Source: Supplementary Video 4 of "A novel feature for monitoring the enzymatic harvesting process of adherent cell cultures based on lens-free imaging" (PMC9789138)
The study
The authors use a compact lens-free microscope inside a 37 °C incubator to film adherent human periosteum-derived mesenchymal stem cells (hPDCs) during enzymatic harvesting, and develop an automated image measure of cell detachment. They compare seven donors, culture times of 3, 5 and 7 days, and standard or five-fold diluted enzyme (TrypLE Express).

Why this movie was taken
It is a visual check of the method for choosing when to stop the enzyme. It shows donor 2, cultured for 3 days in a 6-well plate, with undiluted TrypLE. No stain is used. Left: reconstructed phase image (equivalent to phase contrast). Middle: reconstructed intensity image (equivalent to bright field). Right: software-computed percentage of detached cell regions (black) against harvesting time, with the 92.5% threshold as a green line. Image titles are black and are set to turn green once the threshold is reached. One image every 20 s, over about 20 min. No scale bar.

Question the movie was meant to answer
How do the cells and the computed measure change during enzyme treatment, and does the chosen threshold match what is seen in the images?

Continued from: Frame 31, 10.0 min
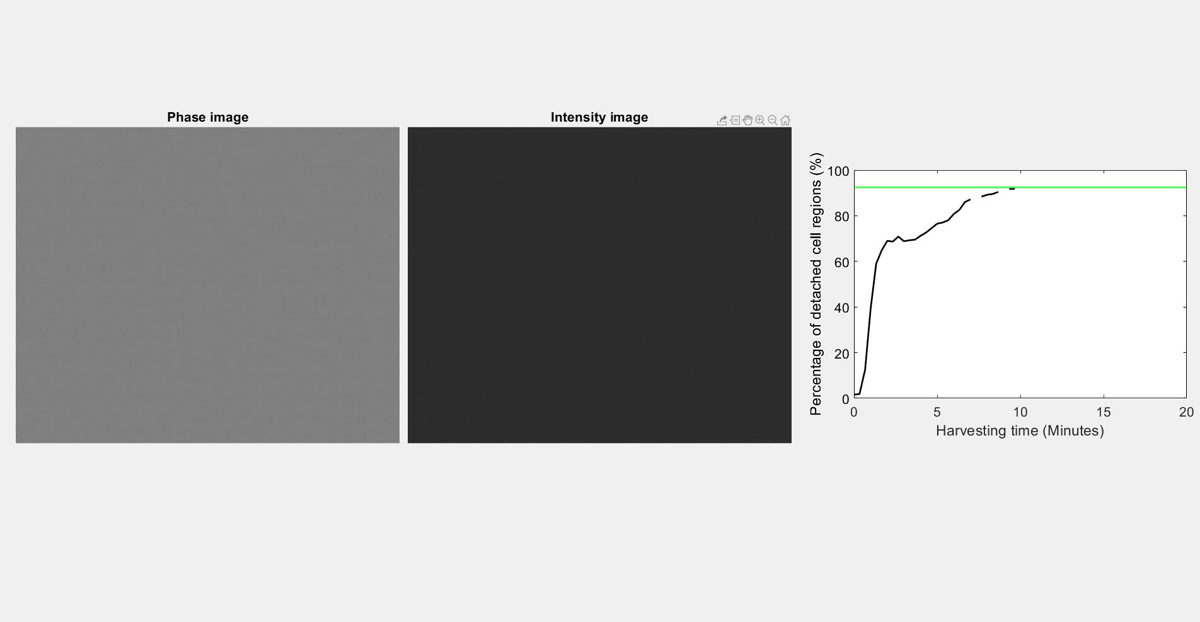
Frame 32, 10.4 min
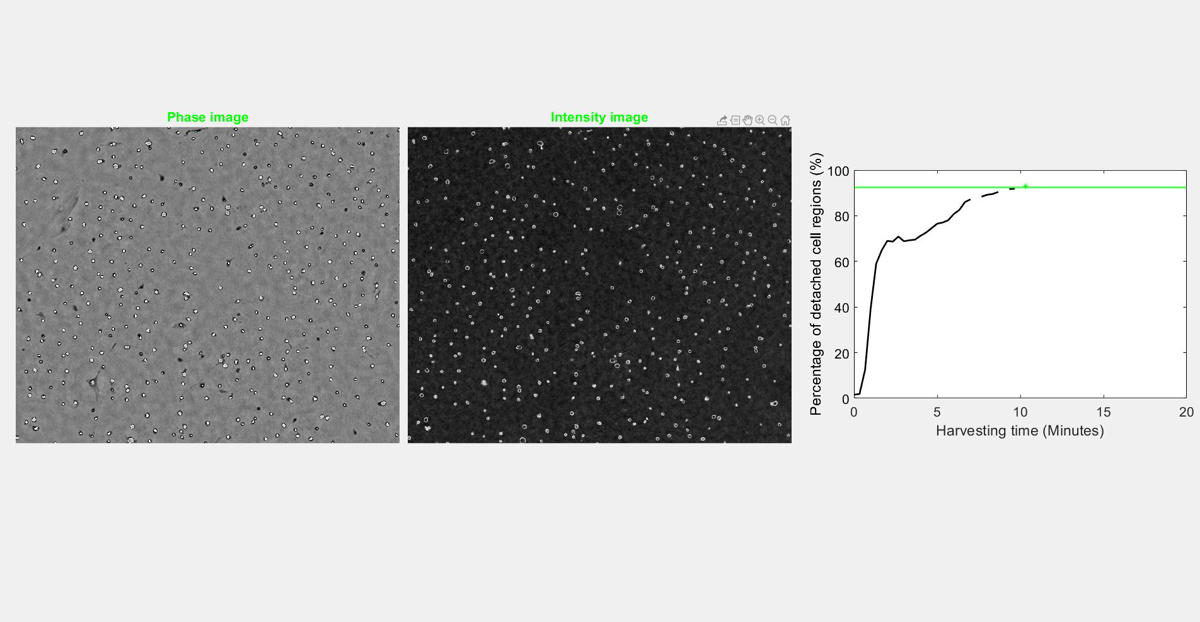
The culture has now reached the chosen stopping point, and it did so through a few late releases rather than any sudden lift-off. The computed measure moves from about 92% at 9.7 min to just over 92.5% at about 10.3 min, and both titles change to mark the crossing. This is one point only slightly above the line, so the next values must show whether it holds.

The cells support the call: almost all are small bright spots or closed rings, as expected once cortical tension is opposed by few anchors, and roughly nine in ten now have a bright, thick centre in the phase image. They occupy the same places as at 9.7 min, so the third blank was also a dropout. The star-shaped cell toward the lower left has rounded its body but still holds two processes, and the broad cell toward the upper left remains flat, so resistant adhesions persist in both. A few small dark bodies also have yet to thicken.

The threshold thus marks near-complete rounding, with most cells probably loose enough to dislodge. Further enzyme would mainly act on holdouts while exposing every released cell to more proteolysis.

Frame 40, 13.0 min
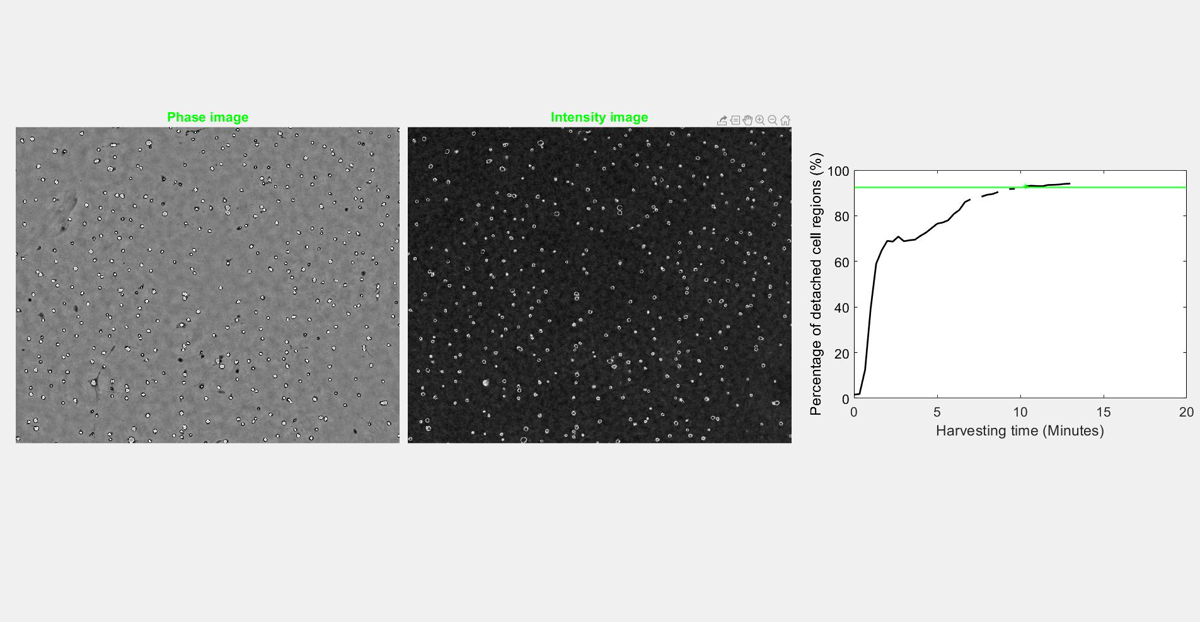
The culture has passed the stopping point and stays there, with release slowed to a trickle because few attached cells remain. The computed measure keeps rising gently from about 92.5% to 94%, roughly 0.6 points per minute against about 2 before, and does not fall back below the line. The crossing at 10.3 min was therefore not a chance fluctuation.

Almost all cells are still compact spots or closed rings close to where they were, including a touching pair near the top centre. Without flow or shaking, loosened cells probably just rest on the plastic. The star-shaped cell toward the lower left keeps contracting: its body grows brighter in both images, as expected of a thickening cell, while two tapered processes still hold it. The broad cell toward the upper left has stayed flat and spread ever since its neighbours pulled away in the first minutes. These two show that single cells can resist for many minutes longer than the layer around them.

Waiting 2.7 min longer has gained under 2 points, which supports the threshold as a point of diminishing returns. The images do not show whether the extra exposure harmed the released cells.

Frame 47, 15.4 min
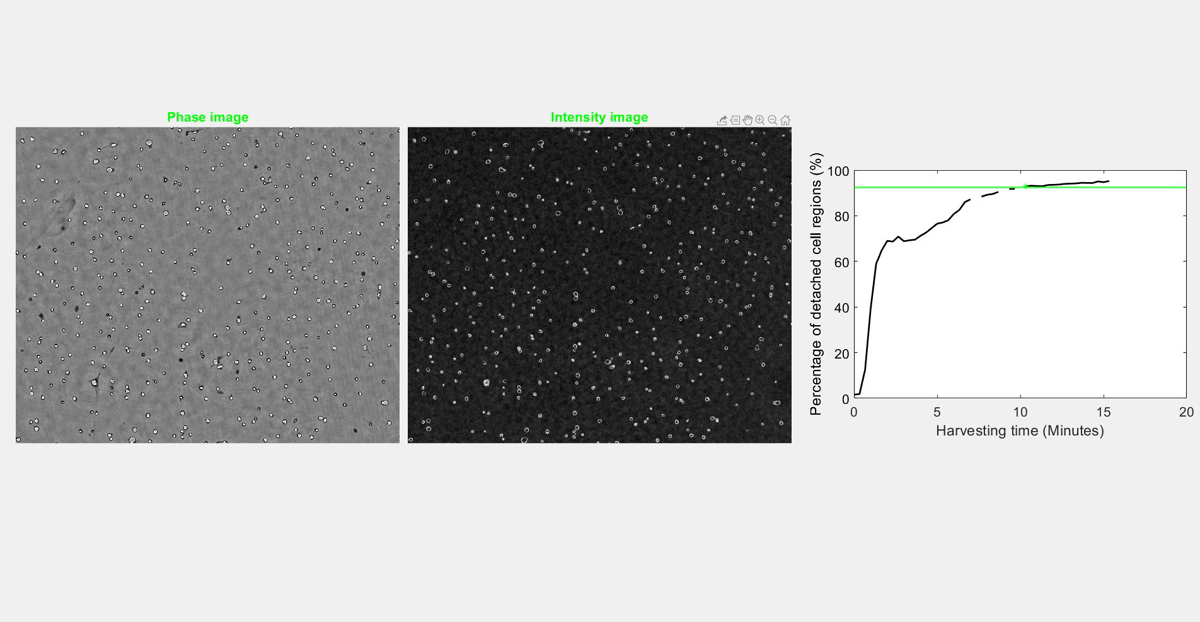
The culture has changed little: it stays in the slow tail of release, with almost every cell already round and only a few resistant ones left for the enzyme to act on. The computed measure creeps from about 94% to 95–96%, roughly 0.5 points per minute, much as before. Individual cells shift only slightly, so loosened cells are probably resting on the plastic in still medium, some perhaps on a last tether.

The star-shaped cell toward the lower left is one of the late releases. Its body goes on rounding, and its solid spot in the intensity image opens into a ring like those of the other rounded cells, only larger. Its two tapered processes remain, so it has contracted without yet freeing its ends. The broad cell toward the upper left is still flat, but its upper end has become blunter and darker, probably a margin slowly drawing in. Both behave as strongly anchored cells yielding slowly.

Five minutes past the threshold have gained about 3 points, with no late wave of release, which again supports stopping near 92.5%.

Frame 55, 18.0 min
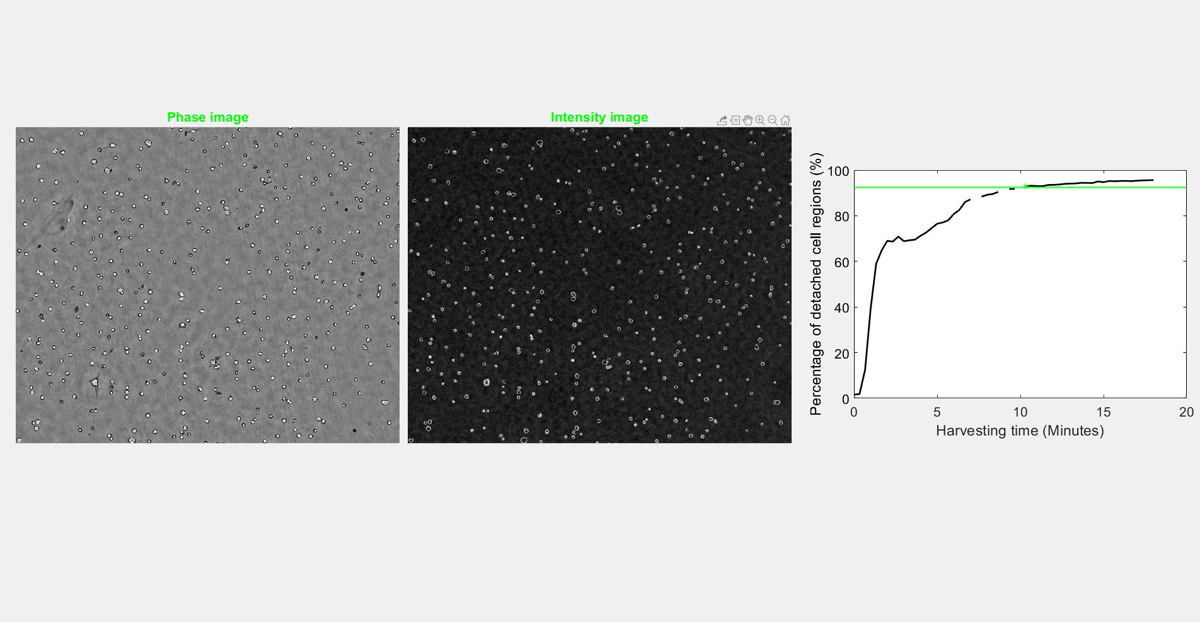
Release has almost stopped, and the rounded cells have reached a near-steady state under the enzyme. The computed measure gains less than 1 point, from about 95–96% to 96%, roughly 0.2 points per minute against 0.5 before. This plateau differs from the one near 70%, when many incompletely released cells were still available for a second wave; now almost none remain visible.

The cells stay as compact spots or closed rings, with only small shifts in position, and pairs and small clusters remain together. Loosened cells probably need flow or tapping to leave the plastic, rather than more proteolysis.

The star-shaped cell toward the lower left is now a clear, large ring in the intensity image, so its body has rounded, yet two processes still run out from it. In other cells, enzymatic rounding likewise leaves retraction fibres behind (PMC10165398), and these may be the same kind of residual tether. The broad cell toward the upper left remains spread and nearly unchanged, the most resistant large cell in the field. Nearly 8 min beyond the threshold have gained only about 3 points, which still favours stopping near 92.5%.

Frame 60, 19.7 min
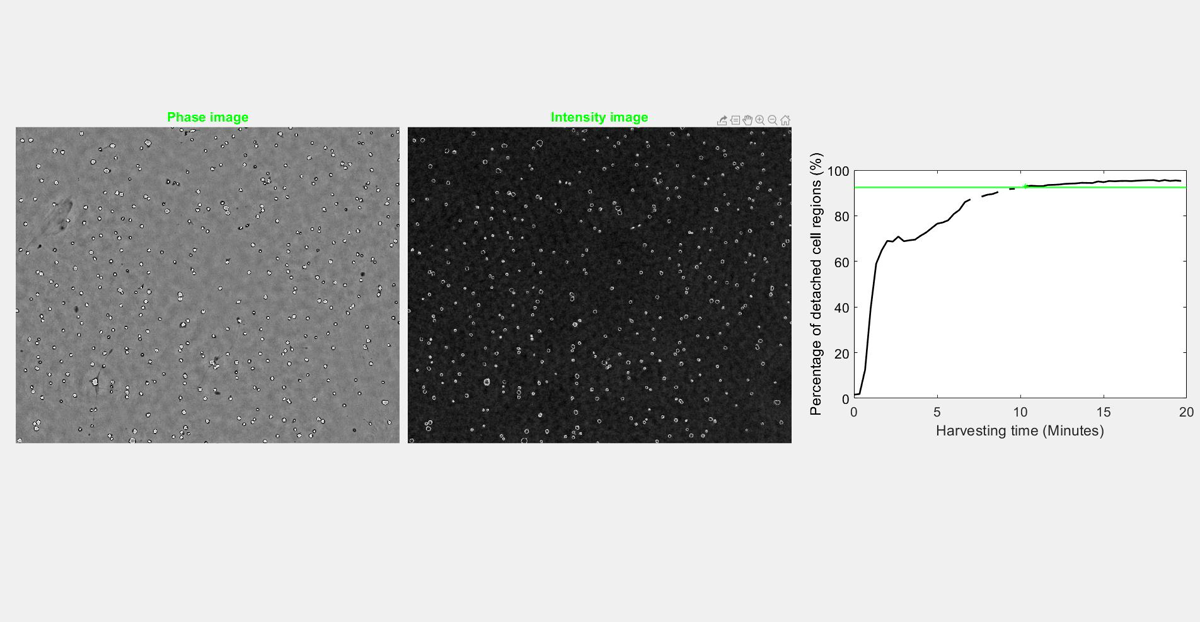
The culture shows no further net release: the rounded cells hold their shape, and the computed measure only wavers around 95–96%, with dips too small to mean re-attachment. The trickle seen until 18.0 min has therefore levelled off, probably because almost no spread cells remain for the enzyme to free. The star-shaped cell toward the lower left keeps a rounded body on two processes, and the broad cell toward the upper left is still flat. The missing 4–5% probably includes such holdouts and a few small dark bodies that never thickened, with some scoring error possible.

Over the whole movie, most cells rounded within about 90 s, paused near 70%, then released more slowly to 92.5% at about 10.3 min. More than 9 min of further exposure gained only about 3 points, so the threshold matches near-complete rounding and a sensible stopping point. Since the crossing, cells have typically moved less than half a cell width, with no shared direction, so nothing is sweeping them off; touching groups have become somewhat more common as neighbours drift together. The images cannot show how easily these resting cells would dislodge, or whether the extra enzyme harmed them.

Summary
Spread stem cells hold themselves flat by balancing actomyosin tension against adhesions to matrix on the plastic. TrypLE probably cuts those anchors, helped by its EDTA, so tension pulls the cells into balls. In other cells, partial loss of adhesion itself triggers the contraction that completes rounding (PMC10165398). At 0.0 min the cells formed an aligned, spindle-shaped layer that barely showed in the intensity image. After a lag of about 20 s, most contracted within about a minute, and the computed measure rose from 2% to 59% by 1.3 min. It paused near 69–71% from 2 to 4 min, while many cells were rounded but incompletely released. A slower second wave carried it to about 87% at 7.0 min, as angular cells and tails became compact, bright rings. Release then tapered, crossing 92.5% at about 10.3 min and levelling at 95–96% by 18–20 min. Two broad cells lagged far behind: one rounded its body only after about 9 min and kept two processes, and one stayed flat to the end. Cells stayed largely in place, so most rounded without visibly leaving the plastic. Blank images at 7.3, 9.0 and 10.0 min were almost certainly imaging failures, since the cells reappeared in the same positions.

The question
The movie answers this partly. It shows clearly how the cells and measure change: both move fast by 1.3 min, and the measure is at 87% at 7.0 min while some spread cells remain. At 10.4 min, when the titles change, roughly nine in ten cells that can be followed have a bright, thick centre in the phase image, so the threshold matches near-complete rounding. By 19.7 min the extra exposure has added only about 3 points, which supports stopping there. The movie does not show that cells at 92.5% can be recovered, because nothing dislodges them, and it does not measure viability. It covers one donor and condition, and dropouts just before the crossing blur its timing by about 20–40 s.

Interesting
First, release came in two waves separated by a pause near 70%. The pause is in the cells, not only in the score: the share with bright, thick centres also stalls at about half from 2 to 4 min, then climbs to nearly 80% by 7.0 min. Companion movies of donor 4 and of donor 5 with diluted enzyme show a similar pause, at other levels. It could reflect two steps, tension-driven collapse followed by slow cutting of residual tethers, or two cell subpopulations; which is uncertain. Tracking single cells, with myosin inhibited by blebbistatin or with EDTA and protease given separately, would help separate these.

Second, two unusually broad cells resisted longest. The star-shaped one, toward the lower left, is spread from the first image and contracts over many minutes; the flat one, toward the upper left, stands out once its neighbours retract at about 1 min and never rounds. Perhaps a larger spread area brings more adhesions or matrix, as in large, possibly senescent cells. My confidence is low. Measuring initial cell area against rounding time, with paxillin and fibronectin staining, would test this.

Third, some touching pairs formed only after rounding: two cells near the top centre were apart at 2.0 min and touching by 7.0 min, and touching groups became more common. Protease-resistant junctions are therefore not needed to explain such pairs. Cells drift individually rather than with their neighbours, which argues against bulk flow; shared residual tethers or chance contact are possible. My confidence is low. Gentle flow, with membrane and cadherin staining, would show whether the pairs separate.

